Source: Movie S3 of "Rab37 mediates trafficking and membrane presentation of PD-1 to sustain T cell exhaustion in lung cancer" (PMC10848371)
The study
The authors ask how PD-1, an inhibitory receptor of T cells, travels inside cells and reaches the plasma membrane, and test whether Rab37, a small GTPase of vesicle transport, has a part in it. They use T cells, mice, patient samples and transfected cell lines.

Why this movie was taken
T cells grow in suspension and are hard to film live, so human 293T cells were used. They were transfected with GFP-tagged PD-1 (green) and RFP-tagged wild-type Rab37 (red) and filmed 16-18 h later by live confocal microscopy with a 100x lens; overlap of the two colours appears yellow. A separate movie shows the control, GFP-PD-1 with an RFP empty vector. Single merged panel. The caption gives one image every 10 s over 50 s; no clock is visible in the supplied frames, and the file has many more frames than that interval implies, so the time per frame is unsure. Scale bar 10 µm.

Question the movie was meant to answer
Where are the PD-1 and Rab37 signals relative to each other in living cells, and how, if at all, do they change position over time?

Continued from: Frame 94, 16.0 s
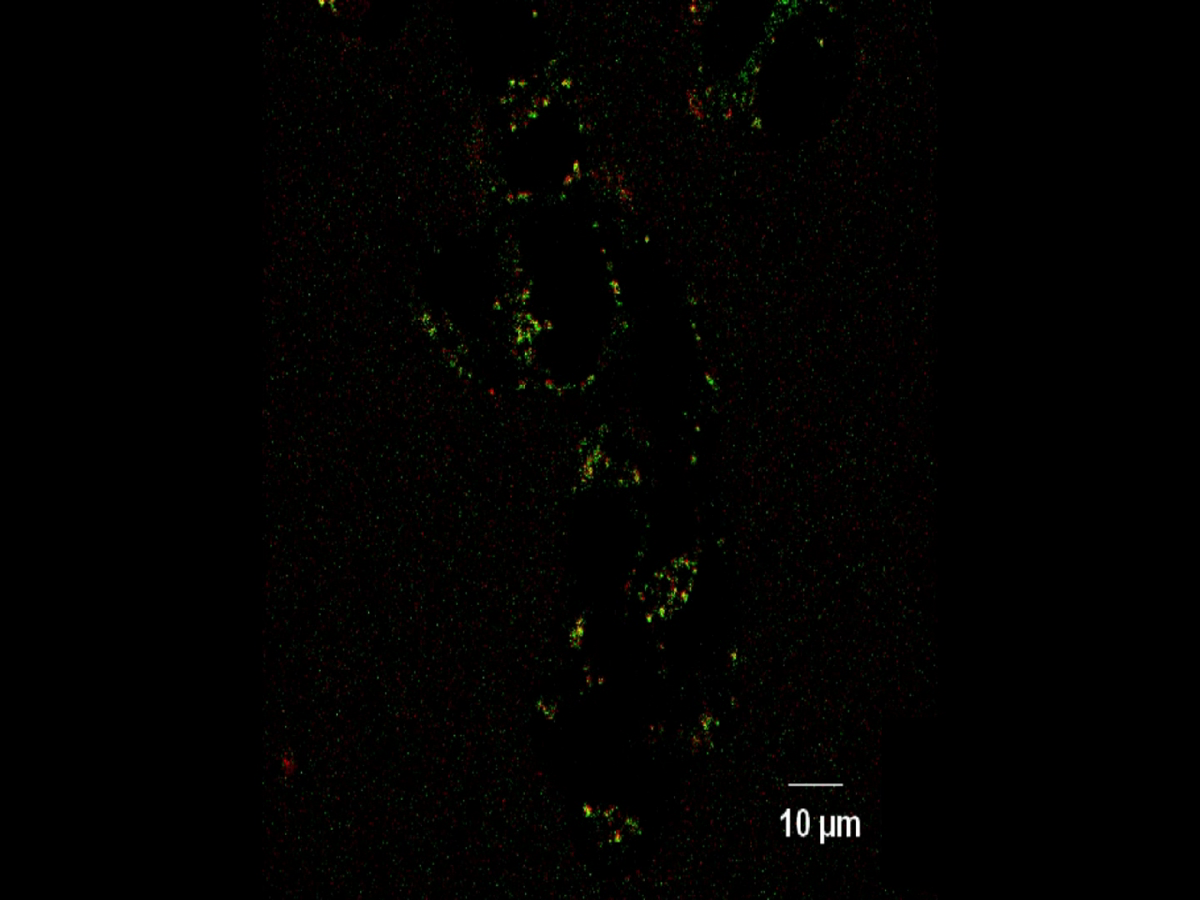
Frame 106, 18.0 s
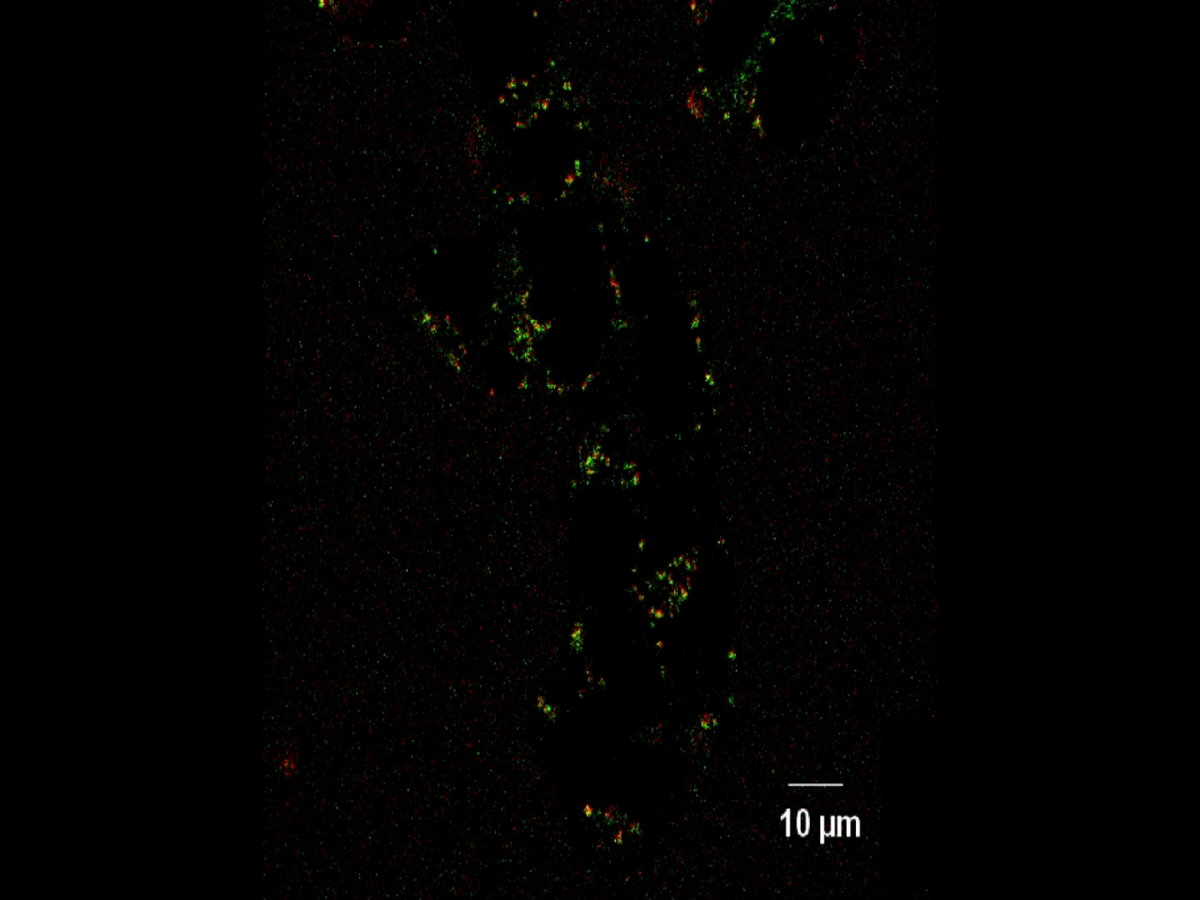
The PD-1 and Rab37 compartments stay anchored while their mix of the two proteins shifts again. Beside the large oval, the swollen mixed body becomes richer in Rab37 about midway and narrows to a Rab37-rich streak with PD-1 at its edges, so the dim centre was short-lived, arguing against a stable swollen endosome. PD-1 may be leaving this carrier or Rab37 joining it, but a different vesicle coming into focus would look the same. Between the oval and the smaller unlabelled area, the PD-1-rich and Rab37-rich neighbours remain side by side, which favours distinct domains or adjacent carriers over momentary flicker.

Along the outer border, mixed puncta build up above the persistent streak without visibly travelling from it. Lower down, the cluster around the unlabelled centre opens into scattered puncta, so that arrangement was also temporary. The neighbouring cell's Rab37-rich patch becomes more compact while its PD-1 band shows no gain, leaving surface delivery unshown.

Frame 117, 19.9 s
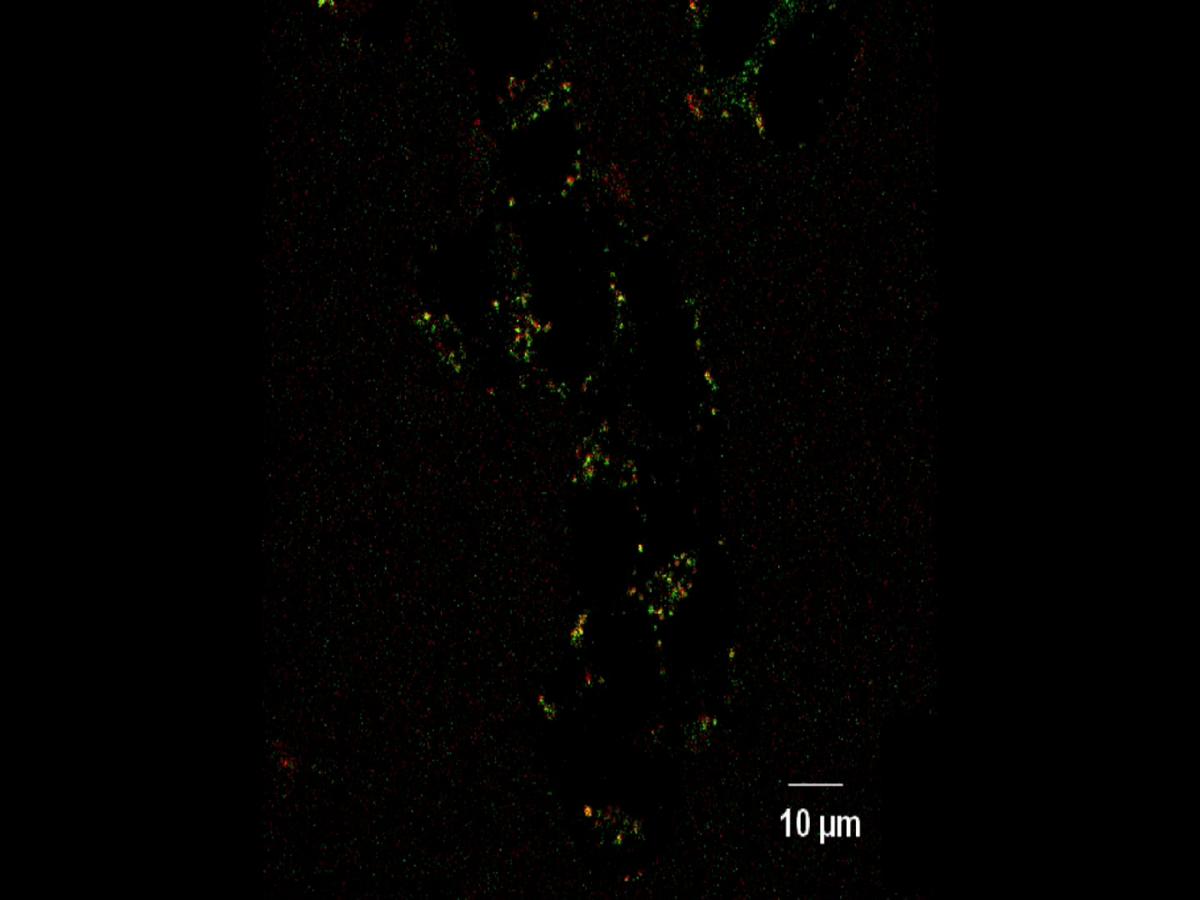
The carriers holding PD-1 and Rab37 stay anchored, and their mix of the two proteins proves reversible. Beside the large oval, the Rab37-rich streak gives way about midway to a mixed punctum within a thin row, so the earlier shift gives no support to lasting exit of PD-1 from that carrier. Different vesicles swapping through this site, or through the focal plane, would explain both changes. Between the oval and the smaller unlabelled area, the Rab37-rich spot persists while its PD-1-rich neighbour dims to small puncta along the border, which favours two separable carriers over fixed domains of one.

In the large mixed cluster and the cluster below the oval, Rab37 becomes more prominent among the PD-1 puncta, perhaps by recruitment or by focal exchange. The lower-edge arc fades again. In the neighbouring cell, PD-1 now traces a branching line, possibly a surface or cell contact, but no carrier is seen joining it, so delivery remains unshown.

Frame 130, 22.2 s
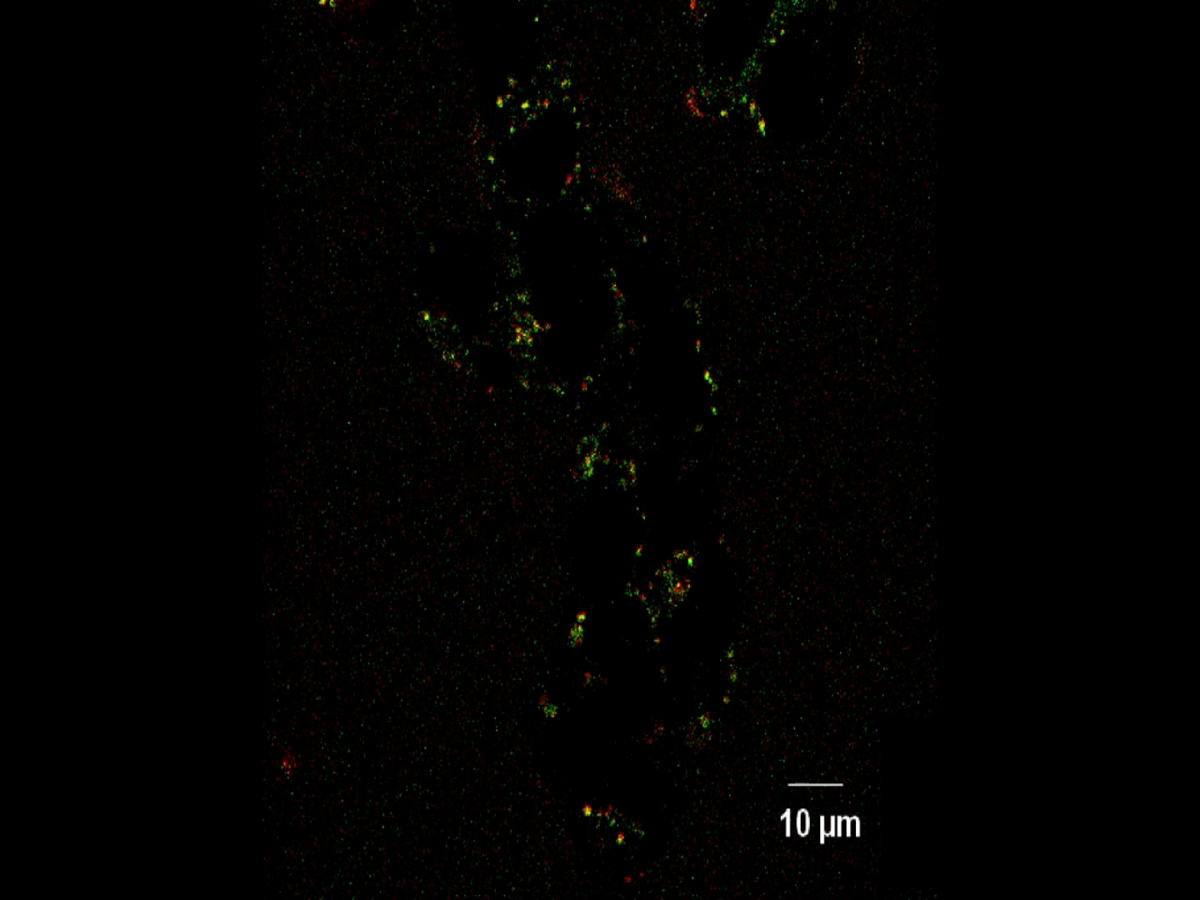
The carriers holding PD-1 and Rab37 stay anchored overall, but those around the smaller unlabelled area redistribute. About midway, the mixed band along its upper border gives way to separate, brighter puncta that then hold, many carrying both proteins, and PD-1-rich spots appear on the flank away from the Rab37-rich spot. Carriers could be dispersing around the border or clustering into larger endosomes, but new vesicles entering focus would look similar, and no path links the old band to the new puncta. The Rab37-rich spot itself persists, again supporting a separate carrier.

Beside the large oval, the mixed row dims, while on the outer border the long-lived streak becomes slightly more PD-1-rich, so the mix keeps shifting at fixed sites. The lower elongated body separates into a mixed punctum and a PD-1-rich part.

In the neighbouring cell, a mixed punctum brightens at the end of the branching PD-1 line. The line itself holds its PD-1 signal, which is now about a quarter higher than at 7.4 s, although the large mixed cluster gained none. PD-1 could be accumulating at this border, or the border could be settling into focus. Its gain is gradual and no carrier merges with it, so surface delivery remains unshown.

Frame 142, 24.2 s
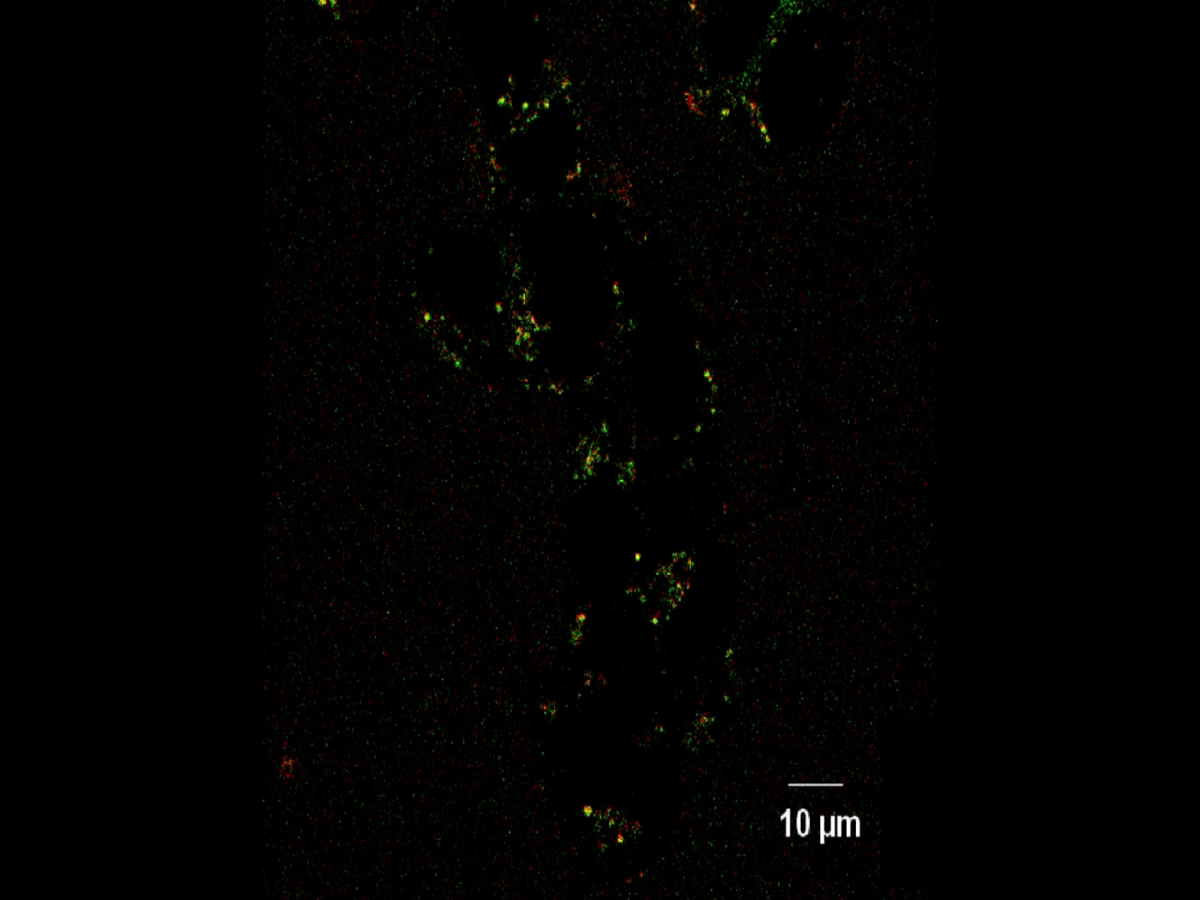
The PD-1 and Rab37 carriers keep their anchored sites, while their mix shifts toward sharing around the smaller unlabelled area. Between it and the large oval, the long-lived Rab37-rich spot gives way about midway to a compact mixed group with PD-1 puncta alongside, then holds. On the opposite flank, PD-1-rich spots become a short row carrying both proteins. Rab37 carriers could be meeting or fusing with PD-1 carriers, but vesicles exchanging through the focal plane would look the same. This weakens my reading of that spot as a lasting separate carrier.

Along the far side of the large oval, the dimming row reduces to one mixed punctum, and the lower-edge arc refills, again fitting a shuffling population. Lower down, puncta again surround a small unlabelled centre, so that arrangement recurs and may reflect a stable unlabelled organelle.

In the neighbouring cell, the terminal mixed punctum becomes part of a short mixed row along the border. The PD-1 line shows no clear gain, so surface delivery remains unshown.

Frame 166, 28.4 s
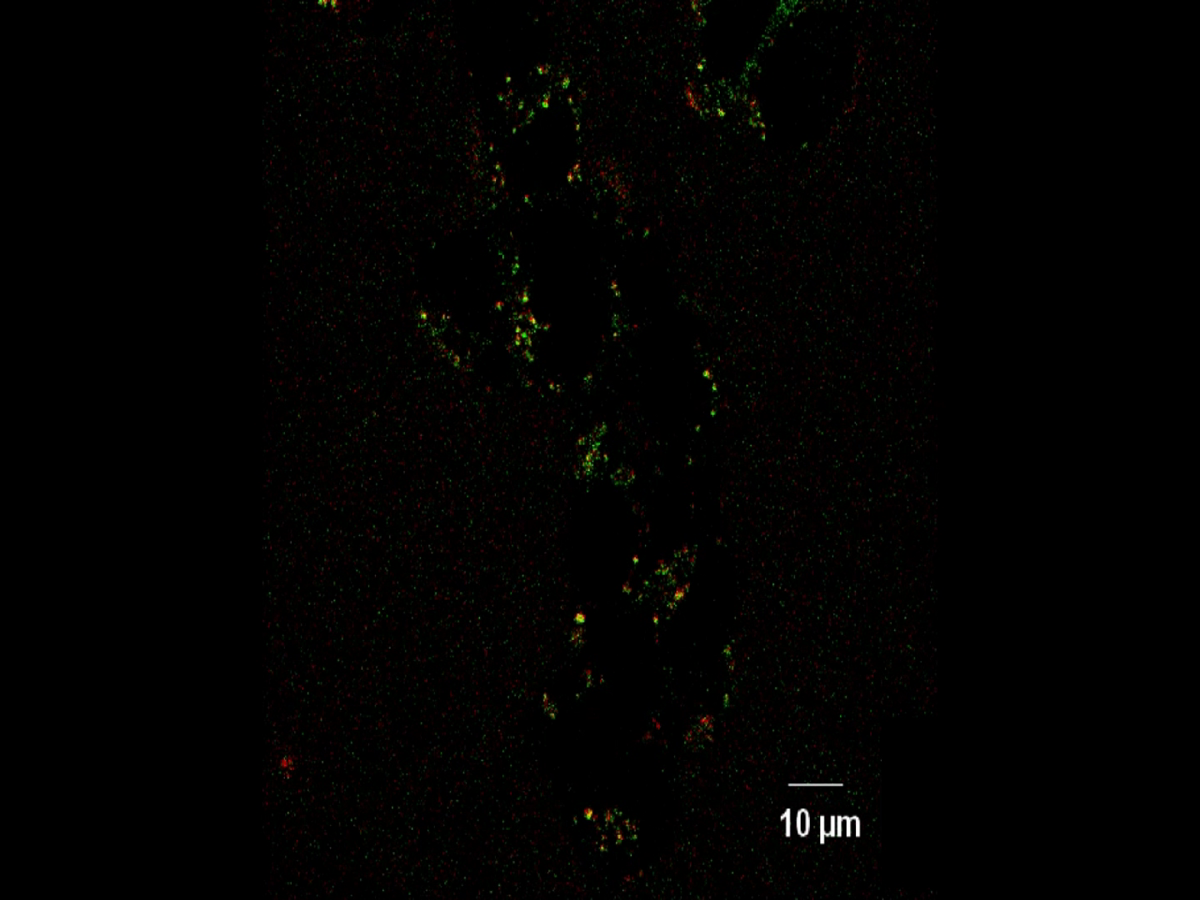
The PD-1 and Rab37 carriers keep their sites, and the large mixed cluster beside the oval loosens late in the interval into discrete mixed and PD-1-rich puncta, with a few more reaching up the same border. Packed carriers or endosomes could be spreading apart there, although a slightly different focal slice would look the same.

On the oval's far side, the lone mixed punctum dims as PD-1-rich spots appear below it. A punctum between this border and the outer one brightens, stays in place and then disappears, so I can't read it as a carrier crossing outward. The mixed group at the smaller unlabelled area persists, supporting lasting co-residence there.

Lower down, the cluster loses its clear centre and gains a Rab37-rich mixed body at one edge, which weakens the idea of a stable organelle inside. In the neighbouring cell, the terminal mixed row breaks into small, mostly PD-1-rich spots. The PD-1 line shows no clear gain, so surface delivery remains unshown.

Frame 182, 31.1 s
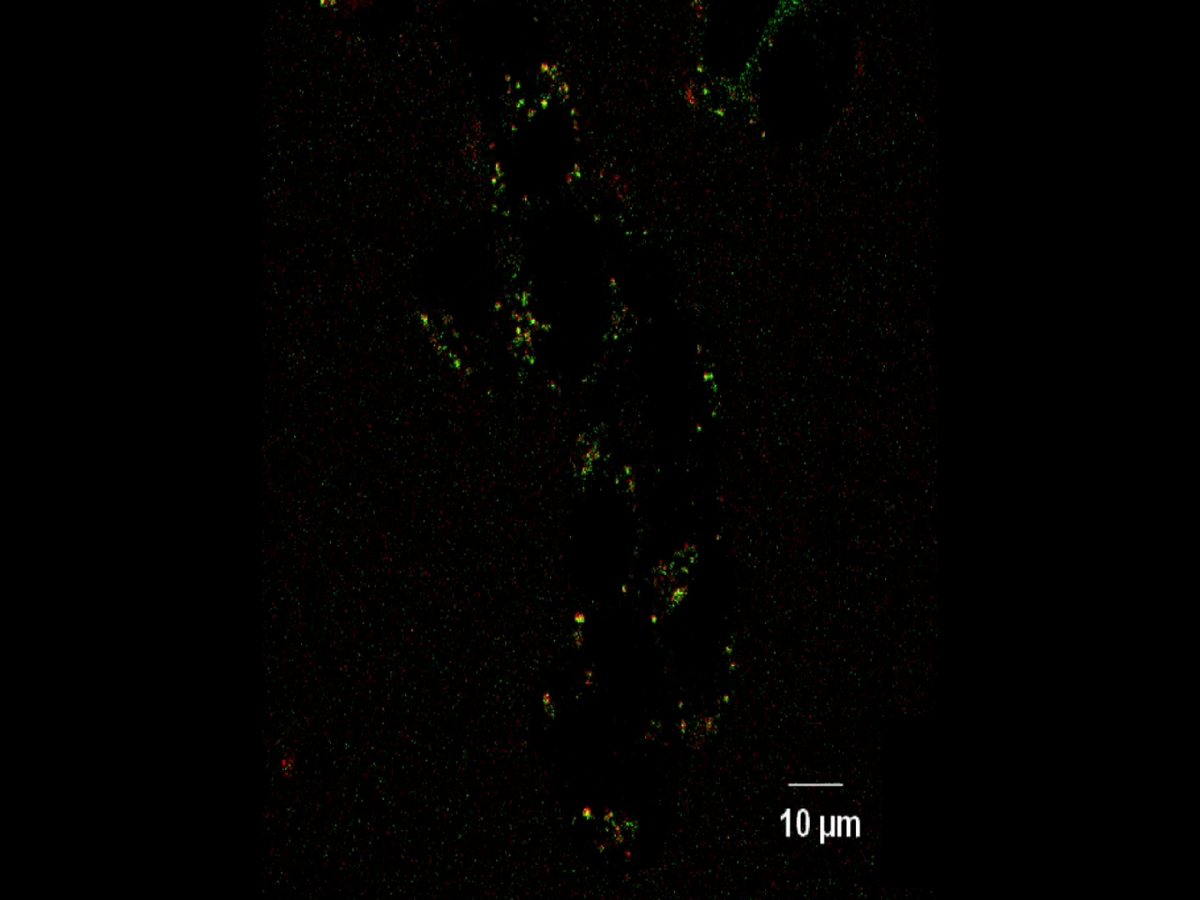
The PD-1 and Rab37 carriers stay at their sites, but the two proteins part company again between the smaller unlabelled area and the large oval. The compact mixed group there resolves about midway into a Rab37-rich spot with PD-1-rich puncta beside it, and this holds. The same arrangement appeared earlier at this site, so my reading of lasting co-residence was too strong. Rab37 and PD-1 carriers probably sit side by side here, meeting and separating, or turning within the focal plane. On the opposite flank, by contrast, mixed puncta become brighter.

In the large mixed cluster, the core persists while the puncta reaching up the border fade to a weak haze, so that spread was brief and not sustained outward transport. On the outer border, the fixed mixed punctum becomes more PD-1-rich, another change of composition without travel.

In the neighbouring cell, most of the small spots below the branching PD-1 line disappear. The line shows no clear gain, so their loss can't be read as fusion with the surface.

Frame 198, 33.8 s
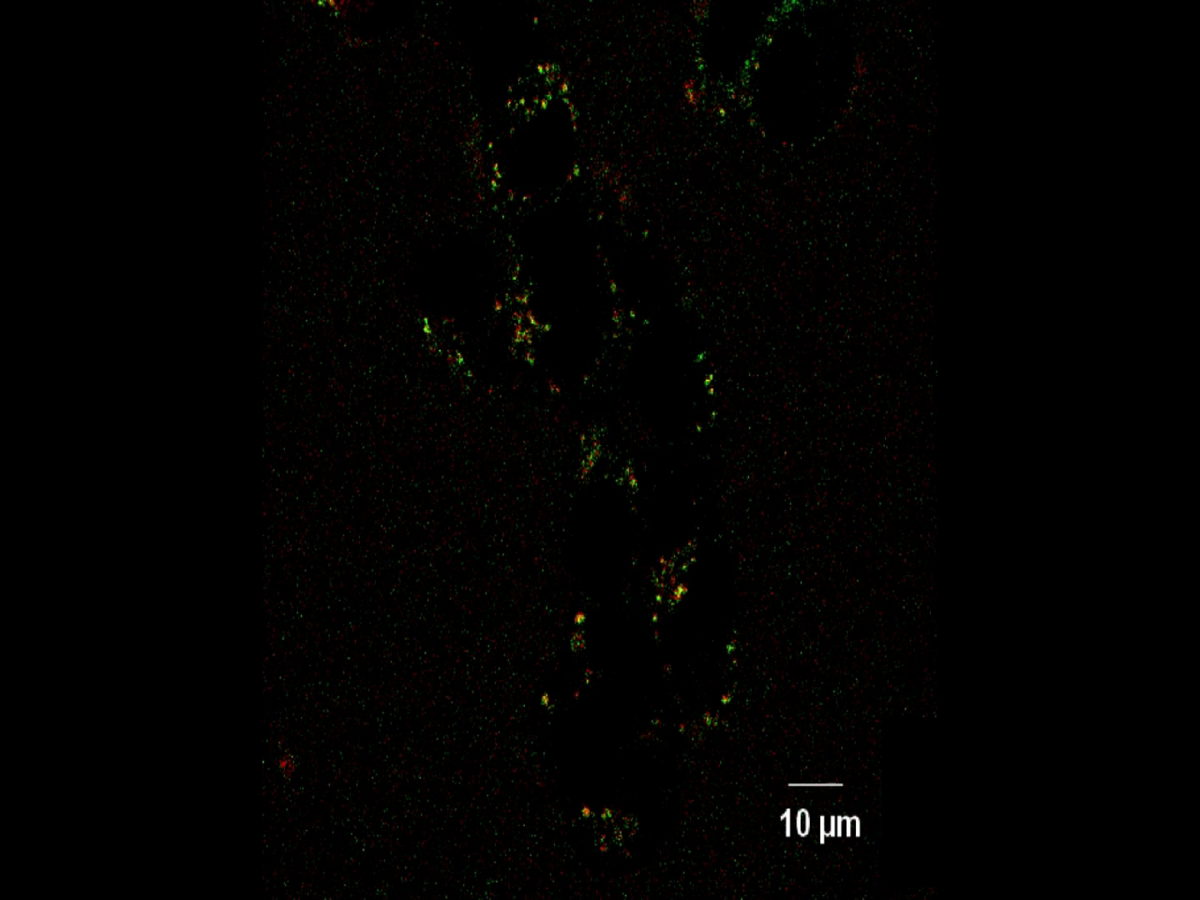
The PD-1 and Rab37 compartments stay in place while their mix shifts in opposite directions at different sites. From about midway, Rab37 becomes more prominent in the large mixed cluster beside the oval, as it did once before. Between the oval and the smaller unlabelled area, the Rab37-rich spot fades late, leaving mainly its PD-1-rich neighbour. Because one site gains Rab37 as the other loses it, a uniform change in Rab37 brightness can't explain both. Local recruitment and release, or carriers exchanging at each site or through the focal plane, could.

On the outer border, a mixed punctum slides about 1.5 µm along the edge toward the fixed mixed one and stops short of it. As it goes, its PD-1 signal roughly doubles while its Rab37 signal falls, so it ends PD-1-rich. A carrier could be shedding Rab37 as it docks, or a PD-1-rich vesicle could be replacing it at nearly the same place. The slide runs along the edge, so it isn't delivery through it.

In the neighbouring cell, the lower part of the branching PD-1 line thins into discrete puncta, and faint spots partly trace the adjacent unlabelled area. PD-1 could be redistributing, but a tilted surface leaving focus fits too, and no fusion or surface gain is visible.

